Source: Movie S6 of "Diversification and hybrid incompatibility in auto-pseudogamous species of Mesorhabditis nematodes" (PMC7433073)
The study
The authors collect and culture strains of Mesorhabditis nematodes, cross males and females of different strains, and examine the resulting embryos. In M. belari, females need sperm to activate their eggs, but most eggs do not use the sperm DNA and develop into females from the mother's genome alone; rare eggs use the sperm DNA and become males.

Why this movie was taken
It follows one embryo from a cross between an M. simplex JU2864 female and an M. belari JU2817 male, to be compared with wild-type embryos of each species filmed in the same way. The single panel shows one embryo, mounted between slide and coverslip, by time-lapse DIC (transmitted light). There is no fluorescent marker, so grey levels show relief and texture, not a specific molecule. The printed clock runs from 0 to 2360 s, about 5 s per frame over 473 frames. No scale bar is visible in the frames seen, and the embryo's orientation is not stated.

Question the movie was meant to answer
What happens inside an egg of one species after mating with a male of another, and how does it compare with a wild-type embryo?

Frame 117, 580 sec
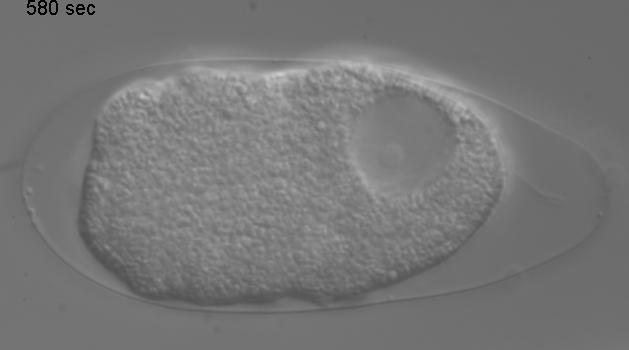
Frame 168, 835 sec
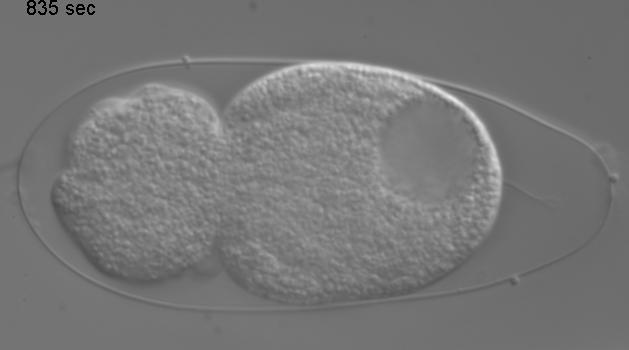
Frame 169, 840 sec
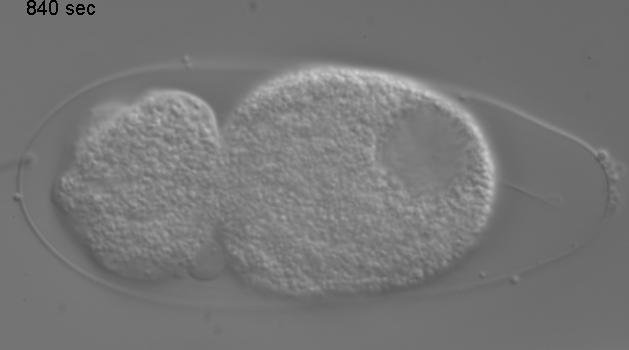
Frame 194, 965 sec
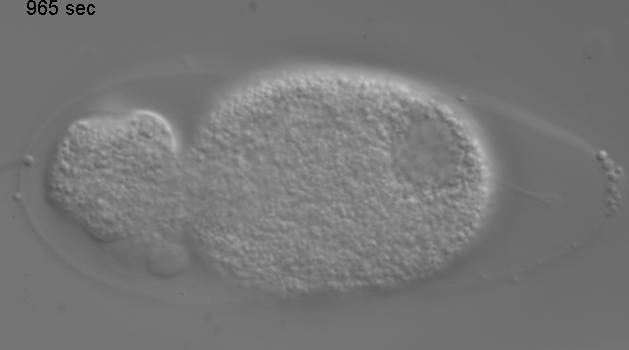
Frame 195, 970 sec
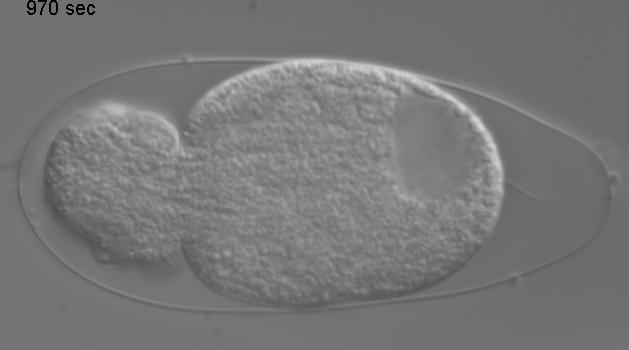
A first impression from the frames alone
One polarity domain and strong pseudocleavage form with no visible aster, and centring then fails. The frames show a smooth domain spreading from the end that holds the only visible pronucleus (580-1145 s), but no granule-free aster beside the nucleus, and the nucleus stays against the cortex. In C. elegans a sperm-derived centrosome normally provides the polarity cue and its asters later centre the nuclei. Here the two functions appear uncoupled. Inference: a foreign or immature centrosome could signal to the cortex without nucleating visible asters, or the nucleus or egg geometry could provide the cue. This bears directly on what foreign sperm supplies.

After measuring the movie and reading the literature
Hybrid egg polarises without visible microtubule asters
In one filmed worm egg activated by another species' sperm, one end smooths and the egg pinches as in normal eggs, although no star-shaped microtubule arrays become visible beside its nucleus, the nucleus does not centre in time and the egg does not divide.

The observation holds in one of one analysable hybrid egg; the causes proposed for it are untested. No stain for tubulin, centrioles, sperm DNA or PAR proteins exists for this egg, and the other hybrid movie bursts.

The whole cortex ruffles until about 550 s. The end holding the only visible pronucleus then becomes smooth (frames 111-116, before the refocus at 117) and stays smooth for about ten minutes while the other end is pinched into a deep pseudocleavage. Outline concavity falls from about 0.053 to 0.021-0.025 at the smooth end and rises to 0.19 at the other.

Wild-type M. simplex, filmed the same way, is the key control. Its gynogenetic egg makes a similar domain, also with no visible aster at onset. Some 140-200 s later granule-free notches appear beside the nucleus, which then centres and builds a spindle. So the lack of an aster at smoothing is ordinary; the lack afterwards is the defect. A ring-texture test gives 0.15-0.48 in 12 of 12 wild-type frames with notches, and 0.49-0.93 in 12 of 12 hybrid frames to 550 s after onset. Three results go against it: the two ranges nearly touch; three later hybrid frames fall as low as notches or lower, on a badly fitted irregular nucleus; and the test misses asters in wild-type M. belari. The hybrid nucleus stays near the smooth end in the window when wild type centres, drifts 30-40 px back much later, and no spindle or division follows.

The source paper carries the aster claim. Tubulin staining found none in 18 of 18 one-cell-arrested fixed hybrids, nine without sperm DNA, and it attributes the arrest to missing centrosomes (Fig 2D). It calls earlier events normal. In the passages read it does not discuss polarity or pseudocleavage.

That leftover is of a known kind. In the nearest paper opened (PMC6417861), C. elegans eggs with ablated centrosomes form PAR-2 domains at both poles (6 of 9) or only anteriorly (3 of 9), and Aurora A on centrioles that build no spindle restores posterior polarity in most embryos. Without Aurora A, flows are about half speed and curved corners are favoured in triangular chambers. Parthenogenetic nematodes can use maternal centrioles. What remains new is one Mesorhabditis egg with a single smooth domain and strong pseudocleavage.

The interpretation is partly supported: smoothing proceeds without visible asters, but a silent foreign centriole, the tapered egg end or the nucleus could each give the cue, and smoothing is only a proxy for PAR polarity. Staining PAR-2 or myosin and centrioles in sperm-negative hybrids would separate these.

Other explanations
1. Asters present but out of focus or too weak for DIC, about 0.15. For: one plane at a time, the M. belari control, low late ring values. Against: several focal levels, failed timely centring, no spindle, and no asters in 18 of 18 arrested fixed hybrids.
2. Absence of an aster at smoothing is itself unusual: not supported. In 1 of 1 wild-type M. simplex gynogenetic movie none is visible at smoothing either; notches come 140-200 s later. Only the later absence is abnormal.
3. Smooth domain as a focus artefact: rejected. It begins at frames 111-116, before the refocus, and persists about 10 minutes across later refocusing.
4. Egg shape or damaged eggshell sets the end, about 0.3 as a contributor. For: pointed right end and curvature effect in C. elegans. Against: rounder wild-type eggs make the same domain with centrosomes; not separable with one egg.
5. The pronucleus supplies the cue, about 0.15. For: it sits at that end before smoothing. Against: in S3 smoothing starts with the nucleus near or left of the middle. Untested otherwise.

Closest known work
Nearest: PMC6417861 (Klinkert 2019, opened, long sections): C. elegans without centrioles still polarises, usually bipolar, sometimes a single anterior domain; Aurora A on PCM-free centrioles gives posterior polarity in most embryos while no spindle forms. Same: polarity separable from asters. Differs: genetic or laser manipulation with PAR markers, mostly two domains; flows measured in air-1(RNAi) are weak. Left as new: one Mesorhabditis hybrid egg with a single smooth domain and strong pseudocleavage.
PMC7433073 (source, opened, passages plus a long section): same cross; aster and centrosome absence and spindle failure reported; polarity not discussed in what I read.
PMC11258339 (opened, passages): parthenogenetic R. diutinus and D. pachys keep maternal centrioles whose position correlates with the posterior pole. Differs: functional centrosomes there. Its reference list names Cowan & Hyman 2004, 'Centrosomes direct cell polarity independently of microtubule assembly' (title seen only).
PMC5794175 (opened, passages): first divisions of 42 nematode species; nothing relevant found.
PMC6584329 and PMC9799973 (abstracts only): centrosome cue, Aurora A and cortical ECT-2.

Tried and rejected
The first outline masks included the eggshell, one run returned nothing, and the replacement mask is still loose in the wild types. S2 was judged by eye only. Nuclear tracking picked false patches in frames 369, 385 and 433, which were ignored. The ring test is not interpretable from frame 235 on (0.08, 0.20, -0.32), where the hybrid nucleus is no longer elliptical, and it misses asters in wild-type M. belari. S5 is unusable: the egg bursts. Literature searches on nematode hybrids, Mesorhabditis and centrosome-less polarity returned no report of polarity in such a hybrid.

